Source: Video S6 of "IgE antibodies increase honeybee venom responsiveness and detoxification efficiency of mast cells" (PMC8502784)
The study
The authors culture mouse and human mast cells, activate them through IgE, collect what they release, and test how this material and its heparin and proteases affect honeybee venom.

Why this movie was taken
It is one condition of a venom toxicity assay on mouse 3T3 fibroblasts. If it is S6, the venom was first mixed with supernatant from activated mouse mast cells (sensitized with serum from venom-immunized mice, then given 10 µg/ml venom for 1 h), and that supernatant had been treated with protamine, a heparin antagonist. The mixture was put on the fibroblasts and imaging began immediately. Green is Fluo-4, a calcium dye loaded into the cells; turquoise is To-Pro-3, a viability dye that marks nuclei of dead cells. Confocal fluorescence, single field, clock 0 to 60 min over 227 frames (about 16 s apart if evenly spaced). Scale bar 50 µm.

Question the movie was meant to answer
Do the fibroblasts change or die over the hour under this condition, when, and how many?

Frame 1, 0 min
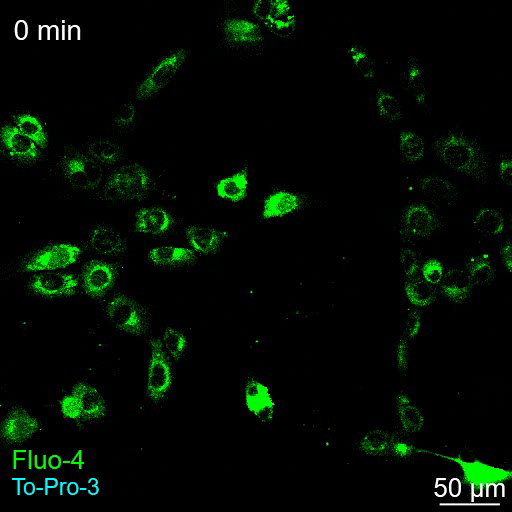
These 3T3 fibroblasts still have working membranes: none of the roughly 50 cells in view has a To-Pro-3-stained nucleus. A healthy fibroblast pumps calcium out and into its ER, keeping the cytosol near 100 nM against a millimolar bath, and its plasma membrane retains Fluo-4 while excluding To-Pro-3.

Honeybee venom attacks that barrier. Melittin inserts into the bilayer and permeabilizes it, and bee phospholipase A2 increases its lytic effect [PMC7221120], so lysis should show as a calcium rise, then Fluo-4 leakage and To-Pro-3 binding to DNA. Mast cells store active proteases bound to heparin [PMC9294451], and both may blunt this toxicity. Nothing in the frames says which of these, if either, has been blocked here; protamine would disable heparin, an inhibitor the proteases.

At present most cells are spread or elongated, with dim Fluo-4 concentrated around darker nuclei. This suggests low resting calcium, with some dye probably trapped in ER, Golgi or mitochondria. A few cells are much brighter, including two isolated ones in the central gap and one with a long, thin process. They may already have raised calcium, or may simply be thicker or more heavily loaded; Fluo-4 is not ratiometric, so one frame cannot say. Since venom is already present, this is an early time point rather than a true untreated baseline.

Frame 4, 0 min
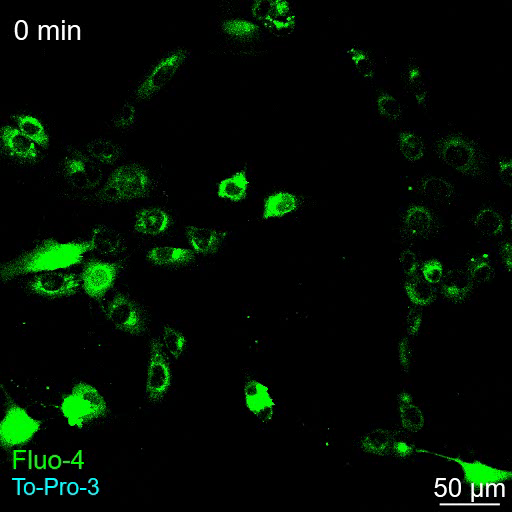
Calcium is now flooding the cytosol of a few fibroblasts while their membranes still exclude To-Pro-3. In under a minute on the clock, four cells on one side of the gap brighten sharply in Fluo-4: the corner cell, the rounded cell of the nearby pair, the elongated cell and the round cell beside it. All four start to rise within the same 16 s. The corner cell reaches nearly its full signal in that single step, while the others go on climbing to the next frame; a broad, spread cell further up the group follows with a smaller rise. Their dark nuclei fill in as well, as expected when calcium passes through nuclear pores, and the elongated cell's thin tail becomes visible, probably because calcium there has risen rather than because it has grown.

Melittin pores admitting external calcium are the likely cause, but receptor-driven ER release, for example by ATP from damaged neighbours, could look the same. The shared onset in separated cells suggests something arriving from the medium rather than a cell-to-cell wave, and the cell directly beside the elongated one stays dim, as does most of the field. Uneven venom mixing or differing cell sensitivity could explain this. Retained dye and the absence of To-Pro-3 staining indicate calcium stress, not yet death.

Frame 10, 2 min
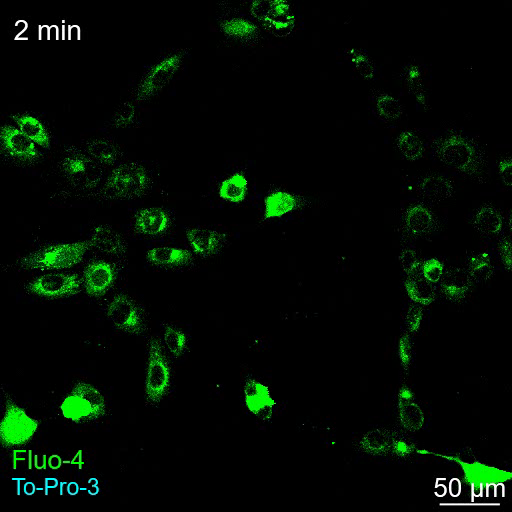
The first surge now ends in opposite ways in neighbouring fibroblasts. The round cell beside the elongated one returns to about its starting Fluo-4 level within roughly a minute and a half, and its nucleus darkens again as a bright perinuclear ring returns; a broad, spread cell nearby also falls back to its baseline. Plasma-membrane pumps and exchangers are probably exporting calcium while SERCA refills the ER, so a brief receptor-driven release, or a few pores that closed or were repaired, fits these two better than lasting permeabilization.

The elongated cell dims as far and as fast, but not by recovery alone: its Fluo-4 drops below where it began, and from about 2 min To-Pro-3 begins to enter its nucleus, still barely above background. Dye is probably leaking out as To-Pro-3 leaks in, the first sign of a breached membrane in this field.

The corner cell and the bright, rounded cell near it stay strongly lit, so their calcium is probably still high, although saturated signal could hide a partial fall. Neither takes up To-Pro-3.

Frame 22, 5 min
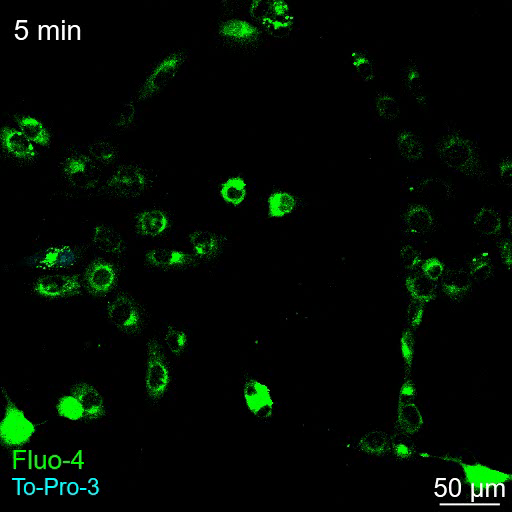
The first fibroblast has clearly lost its membrane barrier. The elongated cell beside the round one loses its diffuse Fluo-4 over about 3 min, keeping only a perinuclear clump and scattered puncta, while its nuclear To-Pro-3, barely detectable at 2 min, strengthens steadily. Soluble dye leaking out as To-Pro-3 enters means lasting permeabilization, probably by melittin with phospholipase A2. The remaining puncta are probably dye trapped in calcium-rich or fragmented organelles, and the faint cytoplasmic To-Pro-3 may be binding RNA.

Its round neighbour keeps its perinuclear ring and a dark nucleus, so recovery still fits there.

The corner cell and the rounded cell of the pair stay bright without To-Pro-3, so high calcium alone has not yet meant lysis. Both draw in slightly, as does one central-gap cell, possibly through calcium-driven actomyosin contraction. By 5 min, one of roughly 50 cells is clearly To-Pro-3-positive.

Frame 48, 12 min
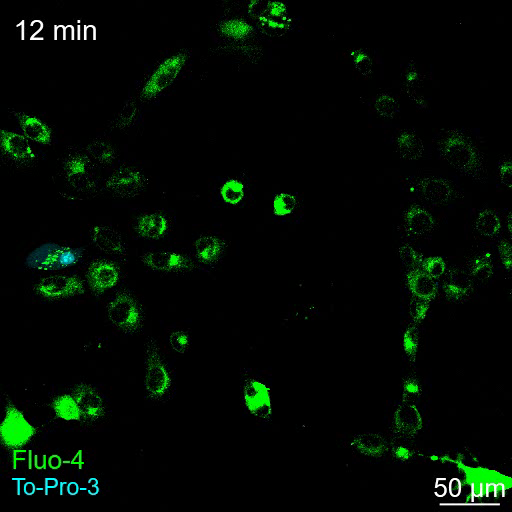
Lysis remains confined to one fibroblast, and its interior is still equilibrating with the medium. To-Pro-3 builds steadily in that cell's nucleus and more weakly through its cytoplasm over about 7 min, as expected when dye keeps entering and binding DNA, and probably RNA. The Fluo-4 puncta persist, so some internal compartments still hold dye.

Its round neighbour keeps its perinuclear ring and stays To-Pro-3-negative, which strengthens the case for recovery there. The rounded cell of the pair loses some of its Fluo-4 signal without To-Pro-3 entry; it may be exporting calcium, but the first cell showed that early leakage can look similar. The corner cell stays bright yet unstained, so sustained high Fluo-4 signal still does not predict prompt lysis.

An elongated cell at the upper edge of the group brightens only at the end, perhaps a new calcium rise. A small cell below the group rounds up, suggesting weakened adhesion or contraction. By 12 min, about one in 50 is dead; without a venom-only control, this cannot be credited to protection.

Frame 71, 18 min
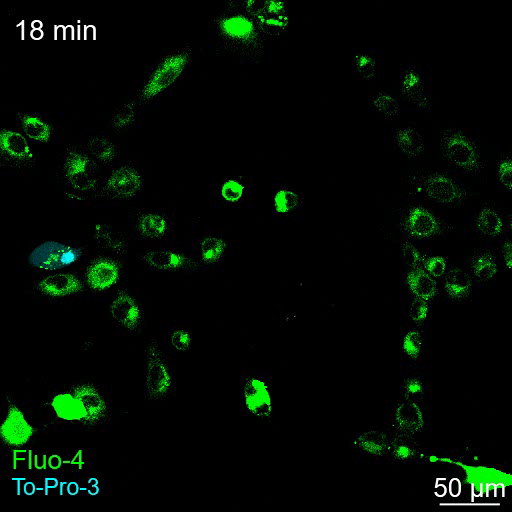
A second round of calcium stress reaches several fibroblasts without breaking another membrane. Within about a minute of the upper elongated cell's rise, a cell at the top edge jumps to a near-saturated signal; the dead cell's round neighbour then brightens by about half in a single frame near 13.5 min, and the rounded cell of the pair climbs back to saturation by about 14 min. All stay raised to 18 min. Thin processes at the rounded cell's edge become visible and then fade; its larger bright outline probably shows calcium filling thin cytoplasm, though swelling is possible. Because it still held plenty of dye, its earlier dimming was mostly calcium clearance rather than leakage. The round neighbour's recovery has likewise proved temporary.

Relapse after recovery suggests that renewed pore formation is outpacing calcium pumps. The near coincidence in separate cells also fits a shared signal such as ATP, or more venom arriving, although cells between them do not respond. The partner of the rebounding cell brightens only slightly, later, so any spread between neighbours is weak.

To-Pro-3 still accumulates only in the first dead cell's nucleus: one in about 50 by 18 min.

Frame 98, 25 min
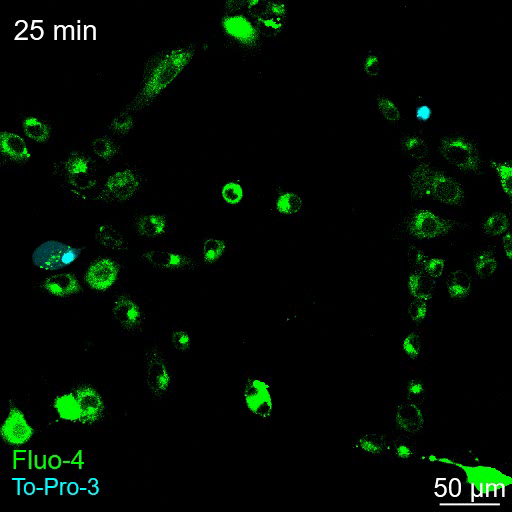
A second fibroblast has now lysed, this time in the far group across the gap. It was one of the dim cells. Its perinuclear Fluo-4 clump brightens and enlarges from about 17.5 min, although the rest of its cytoplasm stays dark. By 19 min the clump breaks into separate puncta as To-Pro-3 faintly enters the nucleus, and within a minute more that nucleus is intensely stained and compact. The puncta then fade almost completely by 25 min, so its organelles are probably losing dye too, unlike those of the first dead cell, which still holds some puncta. The condensed nucleus suggests pyknosis in a ruptured cell.

No cell-wide calcium flood precedes this death; the perinuclear rise may be calcium loading of organelles, or the cell gathering itself into the focal plane as it contracts. Lysis therefore need not follow a flood like those of the first minute, and the corner cell, still bright but slowly dimming, excludes To-Pro-3.

Survivors remain active: the elongated upper cell lengthens, and a faint sheet appears beside a spread cell in the far group, probably lamellar spreading. The rebounded cell of the pair draws in while its partner brightens. By 25 min, two of about 50 are dead.

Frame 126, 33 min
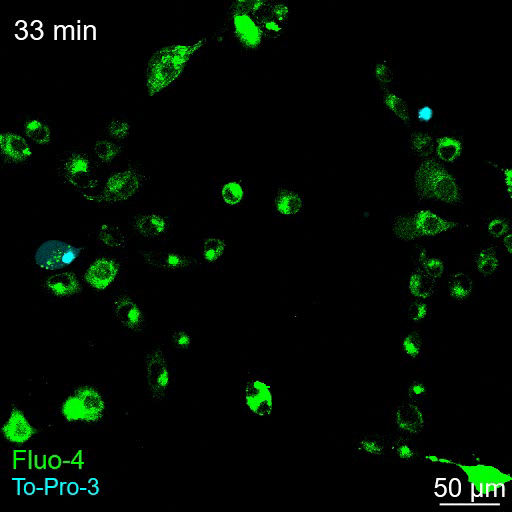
The surviving fibroblasts are now losing shape rather than membrane integrity. No new nucleus takes up To-Pro-3, so two of about 50 are dead at 33 min. In the far group, a spread cell draws in steadily to a compact ring around its dark nucleus, its Fluo-4 becoming brighter, partly because thinner cytoplasm is now gathered. The long upper cell keeps its trailing end until about 30 min, then pulls it in within about 3 min and becomes teardrop-shaped with a mottled, perhaps vacuolated, interior. Calcium-driven actomyosin contraction and weakened adhesion would explain both, though ordinary tail retraction is possible in the upper cell.

Another far-group cell pushes out a smooth, dim lobe with few Fluo-4-rich organelles, distinct by 29 min and persisting. A large bleb, where membrane separates from cortex, seems at least as likely as a lamella, so my earlier spreading interpretation is less secure.

The corner cell has also shrunk to about two thirds of its early area and is dimming slowly, its nucleus visible again as a darker centre. It remains well above its starting signal and To-Pro-3-negative, so its calcium is probably partly controlled, and raised calcium and membrane rupture remain uncoupled here.

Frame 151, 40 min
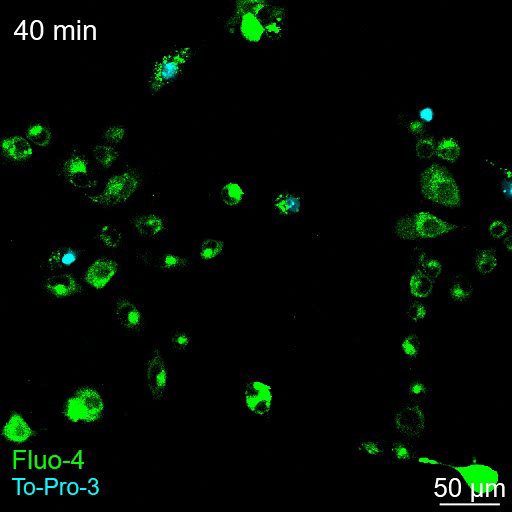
Membrane failure is spreading to scattered fibroblasts: three more lyse in this interval, making five of about 50 dead by 40 min. In the upper teardrop cell, diffuse Fluo-4 gives way to puncta by about 35 min, and To-Pro-3 appears in its nucleus by 36-37 min, then builds. A cell at the far edge takes up To-Pro-3 at almost the same time, and one central-gap cell, among the brightest at the start, follows at about 39 min: it loses its diffuse Fluo-4 within a single frame, just before its nucleus stains. Small cytosolic dye probably escapes through melittin and phospholipase damage, while organelles retain the rest. The teardrop cell's earlier tail retraction and mottling now look like pre-lytic injury rather than ordinary motility.

The first dead cell loses its cytoplasmic To-Pro-3 over several minutes, until none is left by 40 min, but keeps its stained nucleus. Leakage or degradation of RNA would explain this, since chromatin stays put.

In the far group, the dim elongated profiles beside the dead cell retract toward their neighbours, and a large spread cell brightens modestly, consistent with rising calcium. The corner cell still excludes To-Pro-3, so sustained bright Fluo-4 remains a poor predictor of who dies next.

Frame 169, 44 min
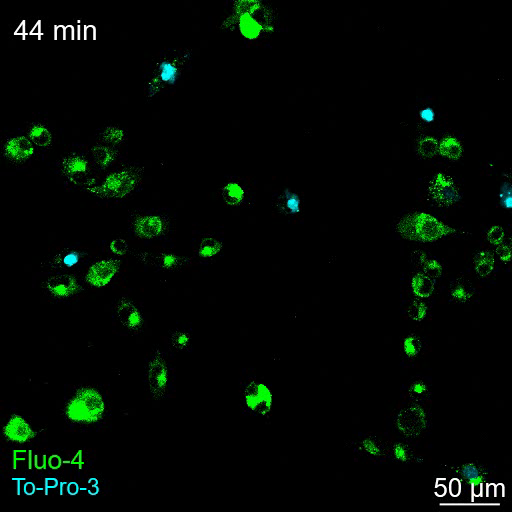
Two more fibroblasts lyse, making about seven of 50 dead by 44 min, and one had stayed intensely bright since the start. This cell, with the long thin process, first gathers the process swellings into a single shrinking bead, suggesting cytoskeletal failure and retraction. Its body stays saturated until 43 min, then empties within about a minute, leaving a Fluo-4 rim and fragments as To-Pro-3 faintly enters the nucleus. So abrupt rupture can follow long-lasting bright Fluo-4; if that signal meant high calcium, calcium overload may delay rather than spare a cell.

In the far group, the large spread cell that had brightened draws in, then becomes punctate with faint nuclear To-Pro-3. This fits calcium-driven contraction before lysis.

The upper teardrop and central-gap dead cells lose most of their Fluo-4 puncta as nuclear To-Pro-3 strengthens, so organelle membranes probably fail minutes after the plasma membrane. The small profiles beside the far group's first dead cell fade almost to nothing without staining. They have probably rounded up out of the optical section, or lost their dye, so I do not count them as dead.

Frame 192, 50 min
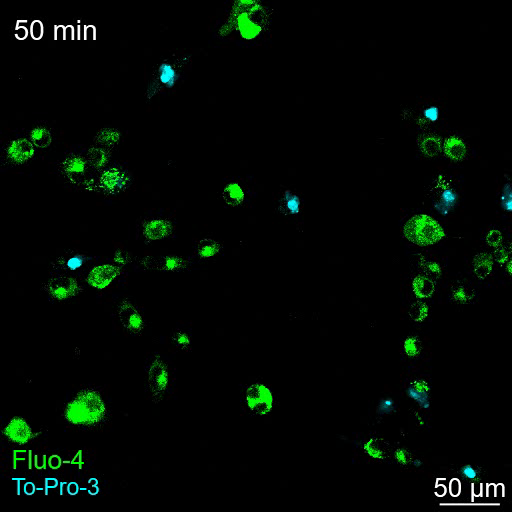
Deaths keep accumulating: three more fibroblasts appear to lyse, making about 10 of 50 by 50 min, compared with two at 33 min. In the near group, a spread cell pulls in its cytoplasm while its Fluo-4 breaks into puncta from about 48 min, and faint nuclear To-Pro-3 follows by 50 min. In the far group, a large, thin-ringed cell collapses into fragments by 46 min. A stained nucleus appears beside it and shrinks to a small bright spot, probably displaced from that cell, which may have been swollen or ballooning. Its small bright neighbour shows the steps in a different order: To-Pro-3 floods its whole cytoplasm around a still-compact Fluo-4 clump at about 49.5 min, and only then does the nucleus concentrate the stain and the clump break up. Here the plasma membrane fails before the organelles visibly fragment. The clustering could reflect local venom or shared injury.

The long-process cell's nucleus stains strongly by 45 min as its remaining Fluo-4 disappears, confirming lysis. The big tailed cell in the far group brightens and rounds up near 50 min without staining, perhaps calcium-driven contraction like that preceding its neighbour's death. The corner cell still excludes To-Pro-3.

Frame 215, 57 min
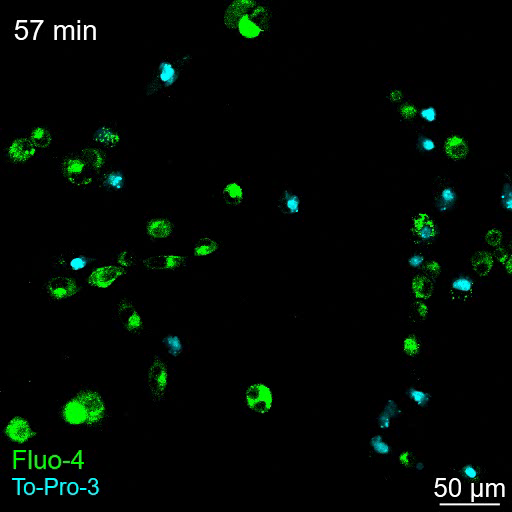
Lysis is accelerating: seven more fibroblasts take up To-Pro-3, making about 17 of 50 dead by 57 min, and five of the seven are in the far group. Cumulative venom damage is probably exceeding what membrane repair can handle, although local venom or material from dying neighbours could add to it. Most follow the earlier order. The big tailed cell collapses from bright and rounded to punctate by 53 min, then its nucleus stains, supporting contraction before lysis there. A dimmer cell beside it turns punctate, and its nucleus stains strongly by 56 min without any obvious calcium surge.

The near-group spread cell loses its puncta as nuclear staining strengthens, confirming its death. The small stained spot I read as a shrunken nucleus reappears by 52 min as a larger, elongated body, so it had probably tilted or left focus. The two faded profiles beside the far group's first dead cell also return as small, round, unstained bodies with evenly spread Fluo-4. They had left the focal plane rather than died, so rounding up was survivable for these.

The corner cell and the bright pair still exclude To-Pro-3, so individual susceptibility differs widely.

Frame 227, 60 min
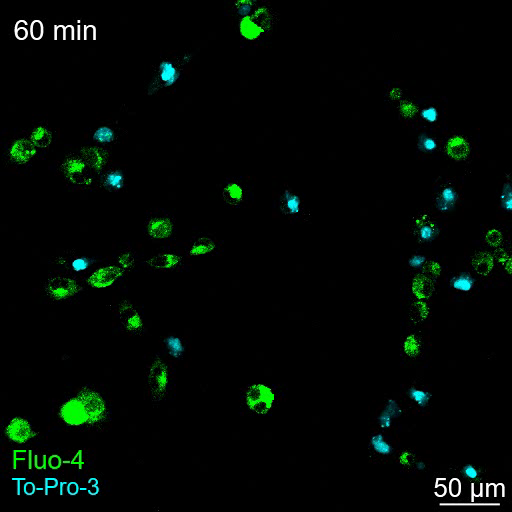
Lysis continues to the end of the hour, with one clear new death: a dim cell at the top edge loses its diffuse Fluo-4 and shows faint nuclear To-Pro-3 by about 60 min. Its saturated neighbour excludes the dye, so brightness again does not predict who ruptures first.

Already ruptured cells keep breaking down inside. A far-group cell loses most of its Fluo-4 puncta over these 3 min while nuclear To-Pro-3 builds; another sheds its last puncta by 58 min, and a near-group cell also becomes nucleus-only. Organelle membranes are probably failing after the plasma membrane, perhaps through continuing melittin and phospholipase attack. An elongated near-group cell shortens without staining.

About 18 cells are now To-Pro-3-positive, against roughly 30 unstained bodies, some possibly fragments, so a little over a third have died. Nearly all these deaths came after 33 min, suggesting cumulative damage outpacing repair. Slow, partial killing with many survivors could mean that the venom was partly neutralized, but which mast-cell component did so, or was blocked, cannot be read from this field.

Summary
Fibroblasts survive venom while pumps, membrane repair and adhesion keep pace with damage. Melittin, aided by phospholipase A2 [PMC7221120], probably supplies that damage by permeabilizing membranes. Within the first minute, four cells show sharp Fluo-4 rises that begin together, and a fifth rises less. One of these admits To-Pro-3 from about 2 min and is clearly lysed by 5 min. Its round neighbour and one cell of a pair recover at least partly, then both relapse at 13-14 min, soon after rises in two upper cells. The corner cell shrinks and slowly dims but stays above its starting signal and To-Pro-3-negative to the end.

A second cell lyses at 19-20 min. Over the hour many survivors draw in or round up, most clearly after 25 min, consistent with contraction and weakened adhesion. Lysis then accelerates: five To-Pro-3-positive cells by 40 min, about 10 by 50 and 17 by 57. In most, Fluo-4 becomes punctate or leaks out around the time To-Pro-3 enters the nucleus, and remaining puncta fade later. A visible calcium surge precedes only some deaths. Late acceleration suggests that cumulative damage outpaces repair, but the movie does not measure repair directly.

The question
The fibroblasts do change and die, mostly late. To-Pro-3 marks none at 0 min, one at 5, two at 25, about seven at 44 and 18 at 60. Against roughly 50 bodies, that is about 35-40%; fragments, overlap and cells leaving focus make the denominator uncertain. Calcium changes begin within the first minute, and rounding is widespread by 44-60 min.

The movie answers whether, when and how many clearly for this field, with approximate numbers. Its treatment remains inferred. One avidin-stained mast-cell movie heads the file sequence, as Videos S1-3 should, so this last file would more naturally be Video S11: human mast-cell supernatant, probably with protease inhibitor, rather than S6 with protamine. The three files just before it fit venom alone (nearly all dead by 60 min), supernatant (none dead) and protamine (many already stained at the start, most dead by 20 min), if they follow the caption's order. On that reading, blocking proteases removes only part of the protection and heparin supplies much of the rest; one unlabelled field per condition cannot establish this.

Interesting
1. Intense Fluo-4 does not predict prompt lysis. The corner cell stays well above its starting signal and unstained for the hour, though it halves in area and partly dims, while dim cells rupture. Survivors may tolerate or slowly clear high calcium, repair membranes well, or simply hold more dye. The mismatch is clear, its cause uncertain. Test with a ratiometric calcium indicator, annexin A2 or ESCRT-III reporters, and removal of external calcium.

2. Membranes may fail in stages. Fluo-4 puncta usually outlast the diffuse signal by minutes, then fade as nuclear To-Pro-3 builds; in one far-group cell To-Pro-3 fills the cytoplasm before the Fluo-4 clump breaks up. I am fairly confident of the order, less so that puncta are organelles; calcium loss could also dim them. Test with ER, mitochondrial and lysosomal markers, comparing melittin alone with melittin plus phospholipase A2.

3. The first dead cell's cytoplasm holds To-Pro-3 at 25 min but has lost it by 40, while its nucleus stays stained. RNA may degrade or escape through larger breaches. This is one cell, so confidence is low. Test with RNase inhibition, RNA staining and sized dextrans.

